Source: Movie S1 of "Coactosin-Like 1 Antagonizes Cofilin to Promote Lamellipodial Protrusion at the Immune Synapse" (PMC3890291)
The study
The authors ask what COTL1, a small protein that binds actin filaments, does to the actin cytoskeleton when a T cell meets an antigen-presenting cell. They compare control cells with cells in which COTL1 or other proteins are depleted or put back.

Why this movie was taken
It is the control. A human Jurkat T cell stably expressing GFP-actin, transfected with empty vector (no knockdown; the vector also carries mCherry to identify transfected cells), touches a Raji B cell loaded with the superantigen SEE, which triggers the T cell receptor. Live confocal imaging began when the T cell made contact. Panels: top left, the B cell dye CMAC (blue); top right, GFP-actin in the T cell (green); bottom left, transmitted light; bottom right, merge. One image every 20 s, about 33 min in total by the methods (the figure legend says 30 min); no clock is printed. Scale bars 10 µm.

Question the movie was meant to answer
In a control T cell touching a B cell, where is GFP-actin found, and how do its distribution and the T cell's shape at the contact change over time, if at all?

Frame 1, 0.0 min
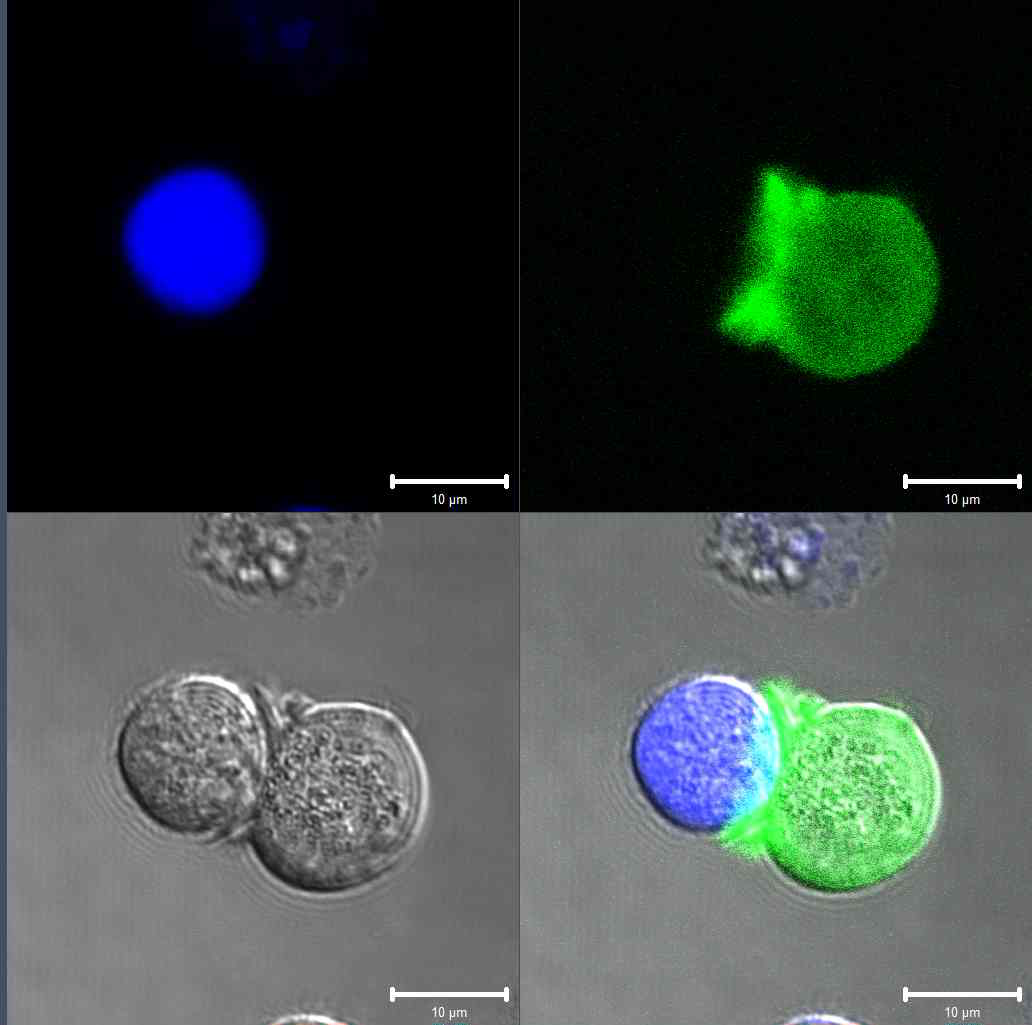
The Jurkat T cell has already polarised its actin toward the Raji B cell, so the synapse is under construction in the first image. SEE bridges MHC class II on the B cell to the T cell receptor. From other work, receptor signalling through Vav, Rac and the WAVE2-Arp2/3 complex then drives branched actin assembly at the contact. That network pushes the T cell membrane outward over its partner, supports integrin adhesion and, by flowing inward, carries receptor clusters toward the centre. COTL1 binds actin filaments; this empty-vector cell has its normal supply, so it sets the baseline for depleted cells.

Here GFP-actin is concentrated along the whole contact and is densest in two flared protrusions that grip the B cell's flanks, about 14 µm from tip to tip. In a single optical section, these are probably the two cut edges of one ring-shaped lamellipodium. The thinner band between them could mean that actin is already sparser centrally. The T cell body is still round, with dimmer, diffuse GFP-actin, probably largely unpolymerised since the probe labels monomers as well as filaments. The B cell also stays round, so the T cell is doing the reshaping. The open question is whether these protrusions persist, spread or retract.

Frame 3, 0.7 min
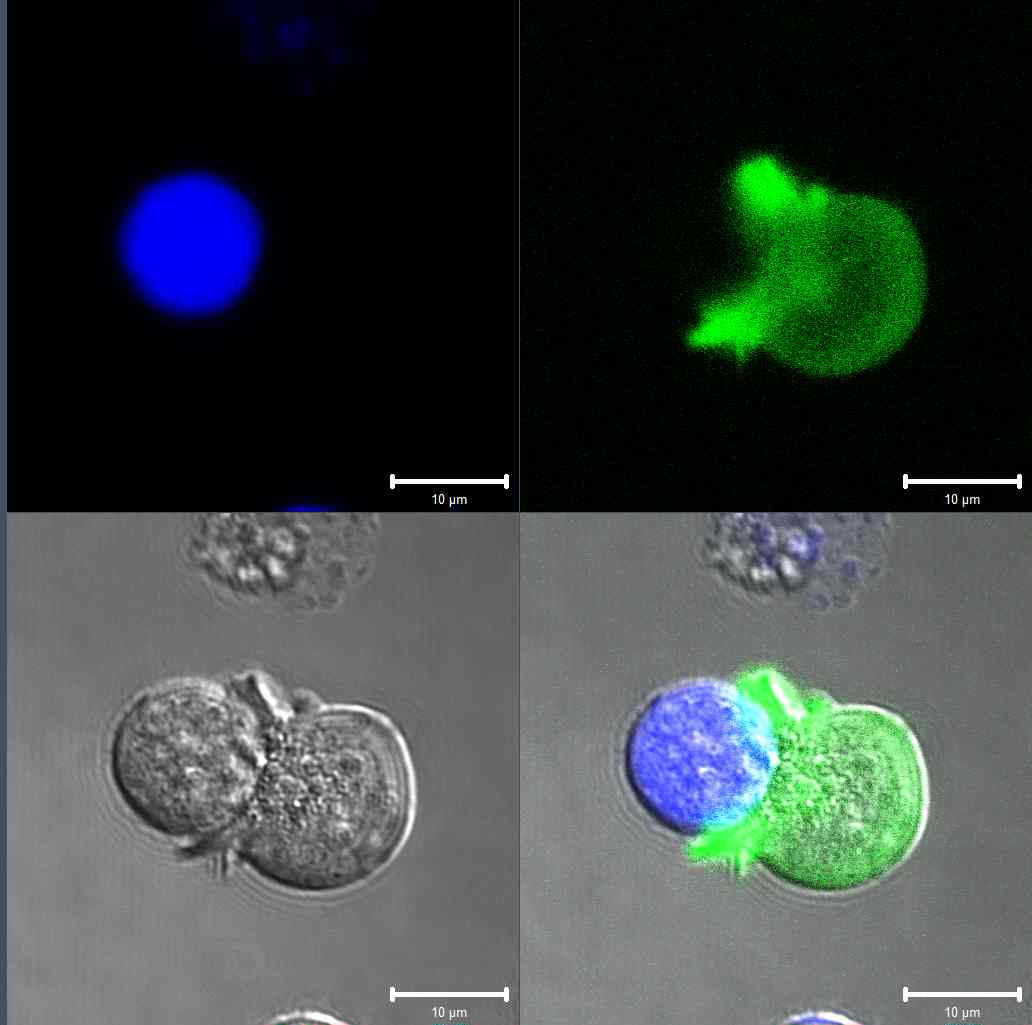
The T cell is converting its actin-rich contact into an actin ring that spreads around the B cell, so the protrusions are extending rather than retracting. The GFP-actin band across the middle is already broken by 20 s and gone by 40 s, leaving only diffuse signal there, while both flank protrusions stay dense. Their leading edges advance about 2–3 µm, roughly 4 µm/min, a plausible rate for Arp2/3-driven polymerisation. The lower one also sprouts short spikes, probably small filament bundles.

Central clearing probably means that filaments there disassemble while assembly continues at the rim, which would also recycle monomers; a slight focus shift could add to it. In cytotoxic T cells, synaptic actin likewise clears within 1 min of contact (PMC4448150). The T cell front now cups the still-round B cell. The T cell's rear follows by about 1 µm, but the B cell shifts about half as far in the same direction, so the cells close on each other by only about 0.5 µm. Granular cytoplasm, spread through much of the T cell at contact, gathers behind the synapse, leaving a smoother, GFP-actin-poor region, probably the nucleus, toward the rear. This suggests early organelle polarisation, though the centrosome is unlabelled.

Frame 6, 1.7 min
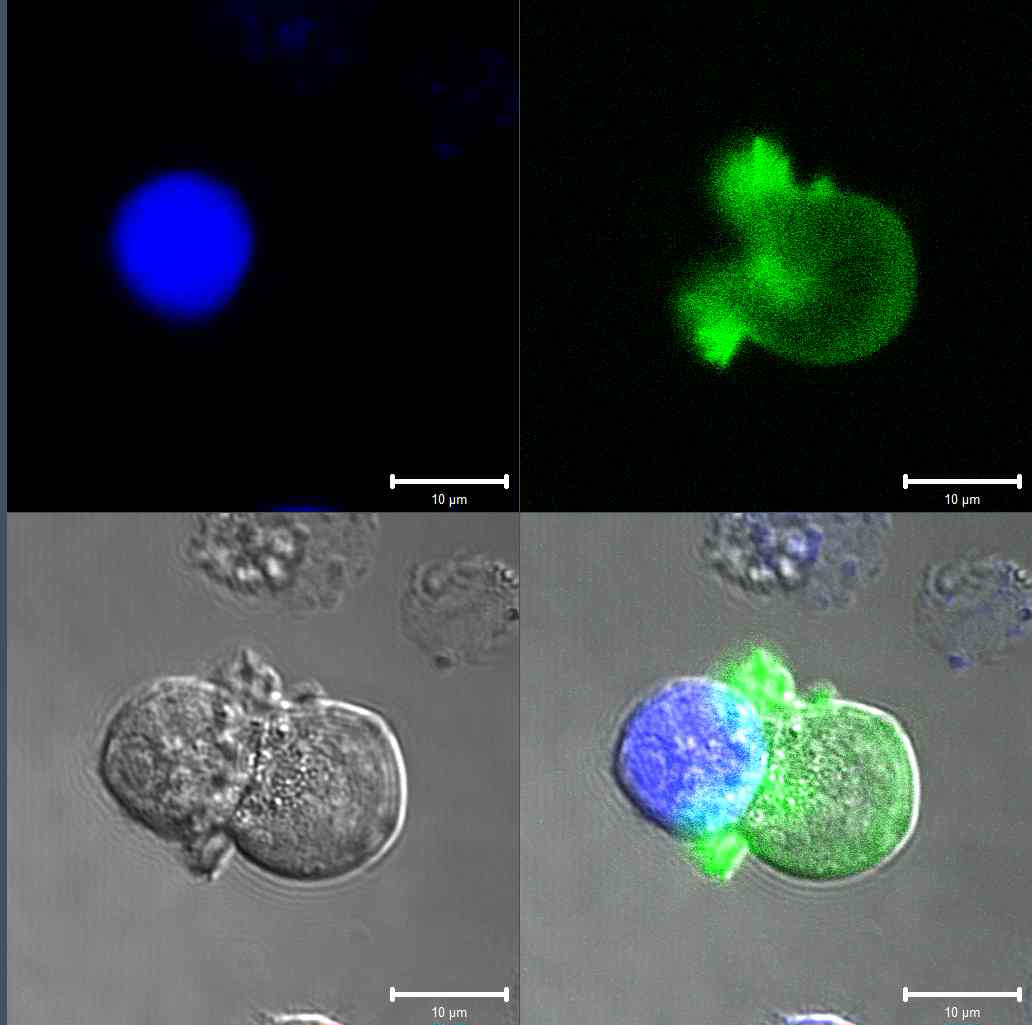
The T cell keeps its actin-rich rim, but the rim's growth turns outward: the flank protrusions stop advancing around the B cell and ruffle instead. The lower one swings from lying along the B cell to pointing away from it, and the upper one broadens and becomes jagged, so their tips now stand about 19–20 µm apart, up from 16–17. Assembly evidently continues, and the membrane probably lifts where integrins fail to anchor it. A dimmer fringe of GFP-actin over the B cell's flanks is probably more of the same sheet, partly out of focus.

The T cell's granules finish most of their move toward the synapse, clearing its rear third. Its cytoplasmic GFP-actin has dimmed by roughly a quarter since contact, perhaps because monomers are drawn into the synapse, though a shift of the section could contribute. GFP-actin also gathers steadily at and just behind the contact's centre, among those granules, so the earlier clearing was not lasting. This could be a fold of the synaptic sheet, or actin on recycling vesicles. Centrosomal actin seems less likely, because it falls as T cells assemble a synapse (PMC8873515). Both cells shift together by under 1 µm, so they cup little tighter. The B cell's outline becomes slightly angular, perhaps under traction.

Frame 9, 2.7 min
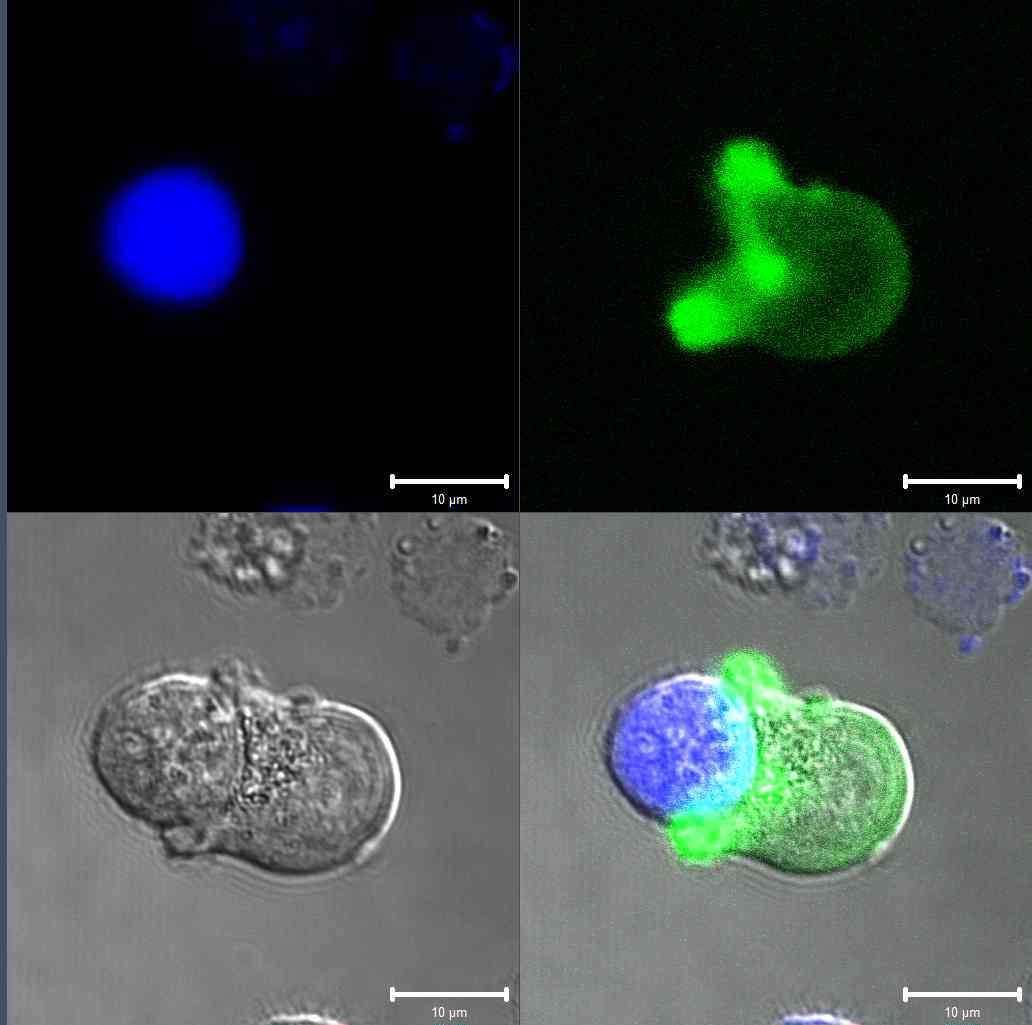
The T cell stops ruffling outward and consolidates its synaptic actin into three dense sites: a compact lobe on each B cell flank and a focus at the middle of the contact. The jagged edges round up, and the lower protrusion swings back along the B cell as its outward corner withdraws, so the tips draw in to about 18 µm. Unanchored ruffles have probably folded back onto the sheet, perhaps helped by myosin contraction, although the protrusions still grip the B cell.

The central GFP-actin condenses from a diffuse patch into a bright spot 3–4 µm wide, just behind the interface, with thinner actin connecting it to both lobes. A simple ring with an empty centre therefore no longer fits. The spot lies among the crowded granules, so vesicle-associated actin remains possible, as does a membrane fold; actin around a docking centrosome is the weaker option. The T cell front now tapers smoothly into its lower protrusion, while its rear stays round.

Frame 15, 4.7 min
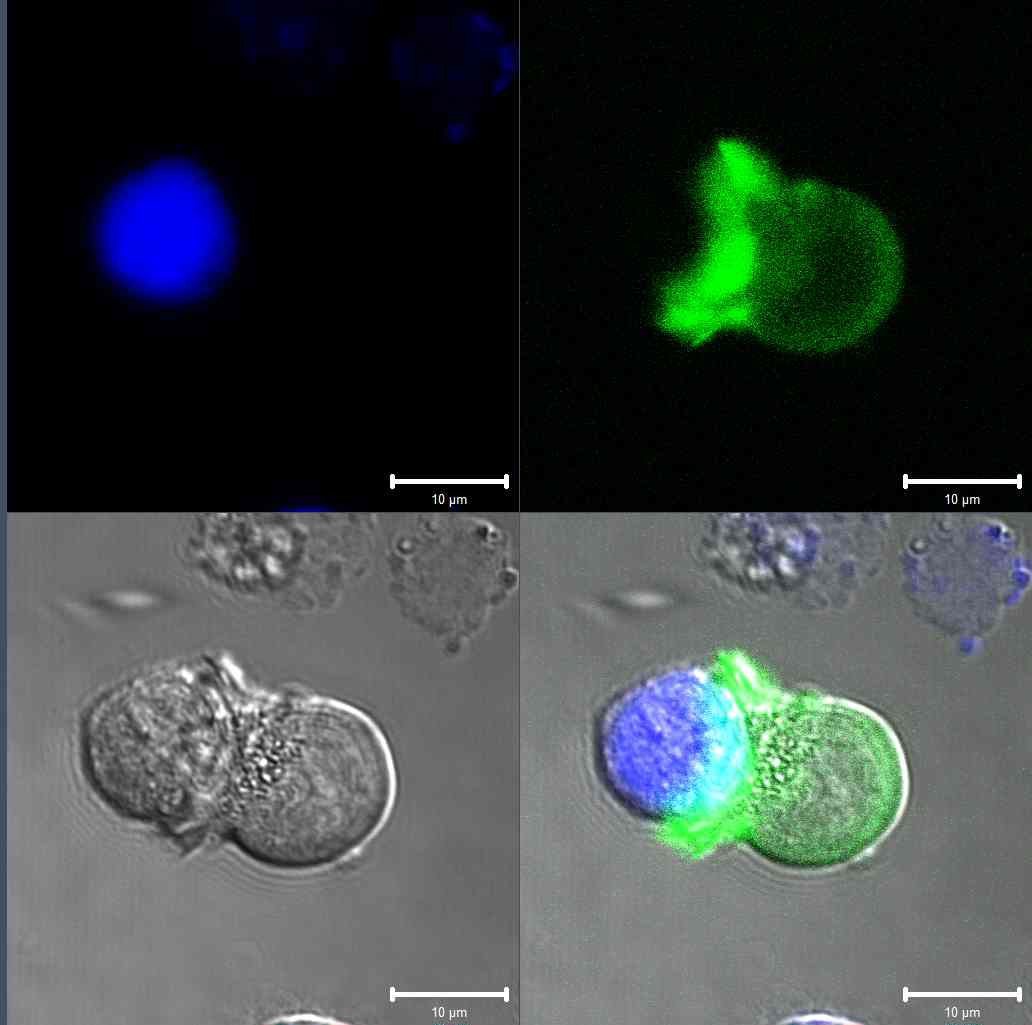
The T cell merges its three actin sites into one dense band along the B cell, so actin now spans the contact instead of clearing from its centre. The central GFP-actin focus moves about 2 µm toward the B cell, then lengthens along the interface, joining both flanks by about 4 min. It now lies ahead of the granules, which stay behind. That weakens the earlier idea of actin around the centrosome or vesicles and favours a synaptic sheet or fold being pressed flat against the B cell. GFP-actin also overlaps the B cell's edge more broadly, probably as the sheet spreads above or below it.

The compact flank lobes thin into jagged edges with short spikes that change from image to image, so rim assembly has resumed, though without net spreading: the tips stay about 17–18 µm apart. Behind the lower protrusion, the T cell's smooth taper becomes a notch as its body rounds up, probably under cortical tension. The B cell becomes more angular beside the upper protrusion, consistent with traction.

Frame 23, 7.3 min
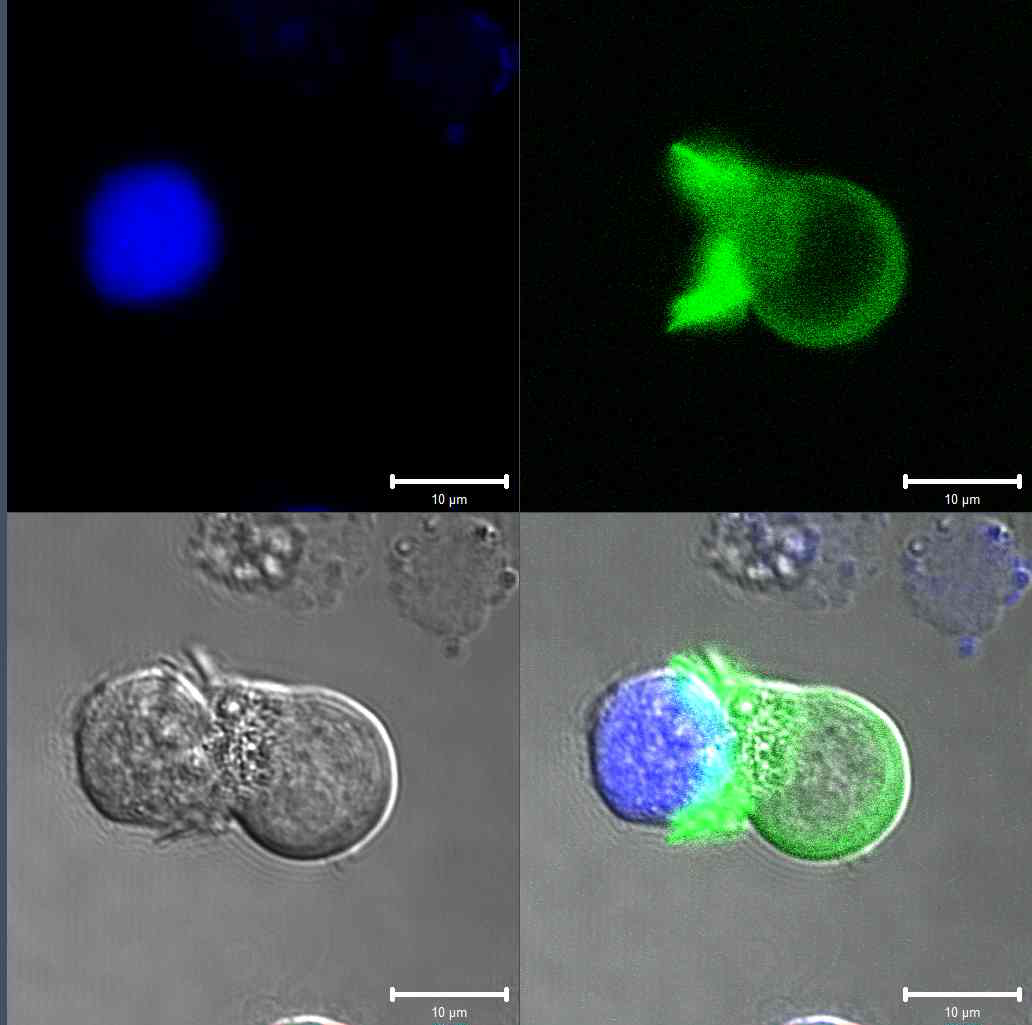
The T cell clears dense actin from much of the contact again, so the continuous band was a transient stage. GFP-actin thins beside the upper protrusion by 5.7 min, and an off-centre gap is clear by 6.0–6.3 min. The remaining dense actin forms an upper lobe and a lower wedge, probably two cuts through an uneven ring. The upper lobe first rounds up, then extends a pointed tip along the B cell by 7.3 min, so local disassembly and renewed edge assembly probably overlap.

GFP-actin brightens in the T cell's cytoplasm and cortex as the band thins. Released monomers could contribute, though a focus shift could too. The granules now crowd up to the interface, with the probable nucleus behind, which suggests organelle polarisation; cleared actin may ease their access. The T cell's upper shoulder fills out and tapers into the protrusion, while the B cell shifts about 1 µm away from the nearly stationary T cell rear, so the pair lengthens without losing contact.

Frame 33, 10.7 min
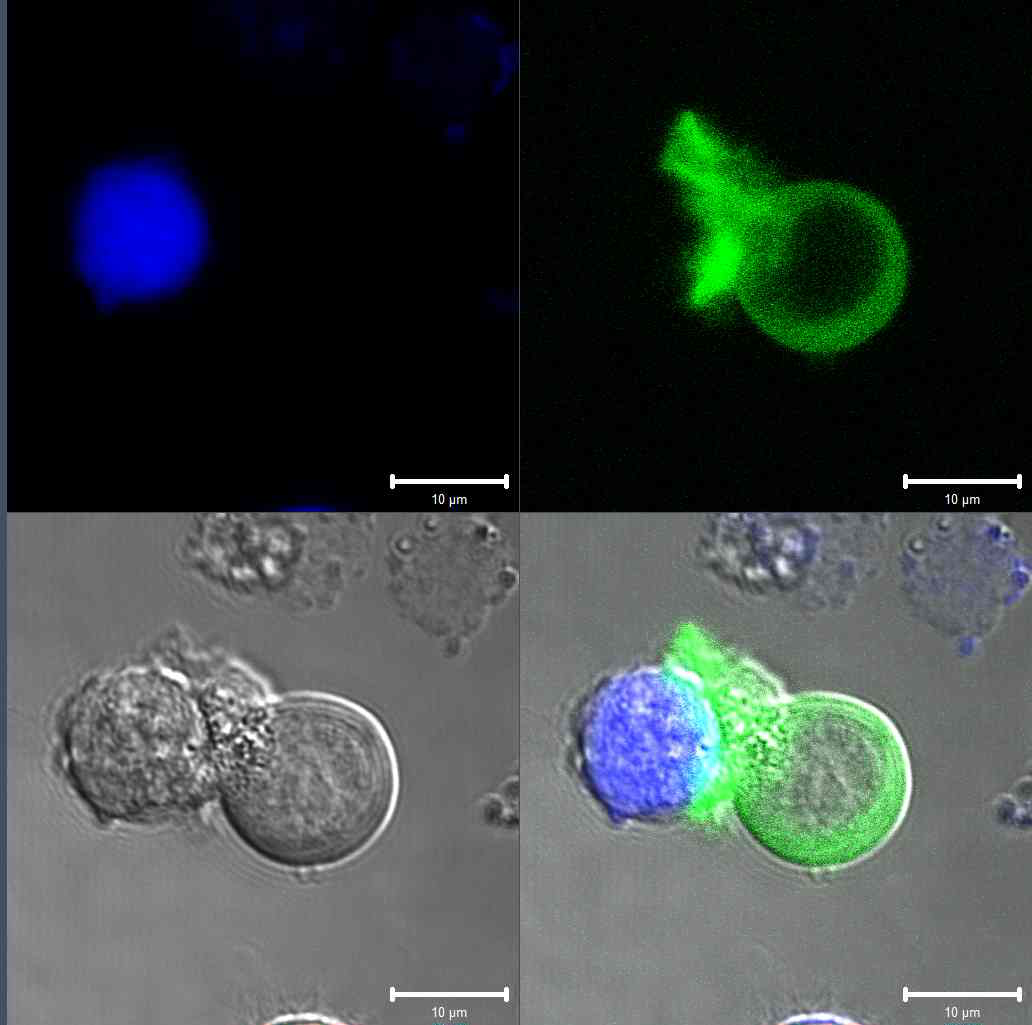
The T cell keeps remodelling its synaptic rim, now unevenly: it withdraws from one B cell flank while it ruffles at the other. The lower protrusion sprouts spikes and forks, then between 10.0 and 10.7 min pulls back about 3 µm to a compact wedge, as if its grip failed or contraction outpaced assembly. The upper one extends a spike, shortens it, then broadens into a fan angled off the B cell, probably a poorly anchored ruffle. The tips stay about 16–17 µm apart because one gains roughly what the other loses. The off-centre gap persists to about 9.7 min, some 4 min after it opened. It then refills with moderate GFP-actin between 10.0 and 10.7 min, just as the lower protrusion withdraws, so actin may be regrouping across the contact as its rim pulls in.

The T cell rounds up behind the contact, and a notch now separates its spherical body from a narrower front packed with granules. Cortical tension probably drives this, while the dark, probable nucleus stays behind and organelle polarisation holds. The B cell rounds up, bears a small bleb and shifts another 1 µm away, consistent with a looser embrace, although the contact persists.

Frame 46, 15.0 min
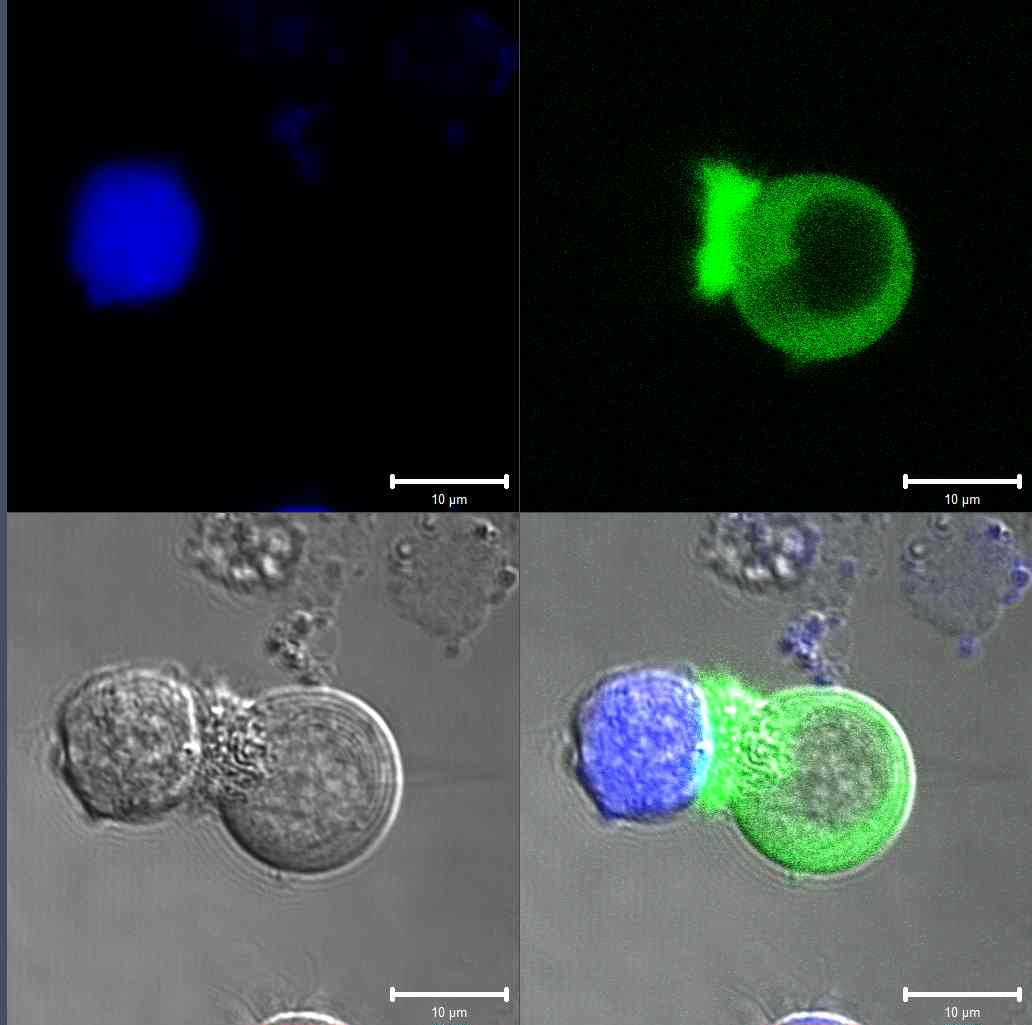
The T cell contracts its sprawling synaptic rim into a short, dense plate of actin pressed against the B cell. The upper fan persists to about 11.3 min and shrinks by 12.0. By 12.7 min dense GFP-actin spans the contact without a gap and stays continuous to 15.0 min, although saturated signal could hide a thinner centre. The tips draw in from about 17 to 12 µm. Ruffling still flares at the upper end, as a frilly sheet at 13.7 min and a thin flap at 14.3, but each folds back. Assembly therefore continues, while retraction, probably helped by myosin, now outweighs spreading.

The B cell's contact face flattens, consistent with the plate pressing or pulling on it. The T cell absorbs its upper shoulder and rounds up behind a short, granule-packed neck. Brighter cytoplasmic GFP-actin now outlines the probable nucleus, displaced rearward and indented on its synaptic side. The indentation could mark a docked centrosome with its organelles, and a small focus shift may sharpen it.

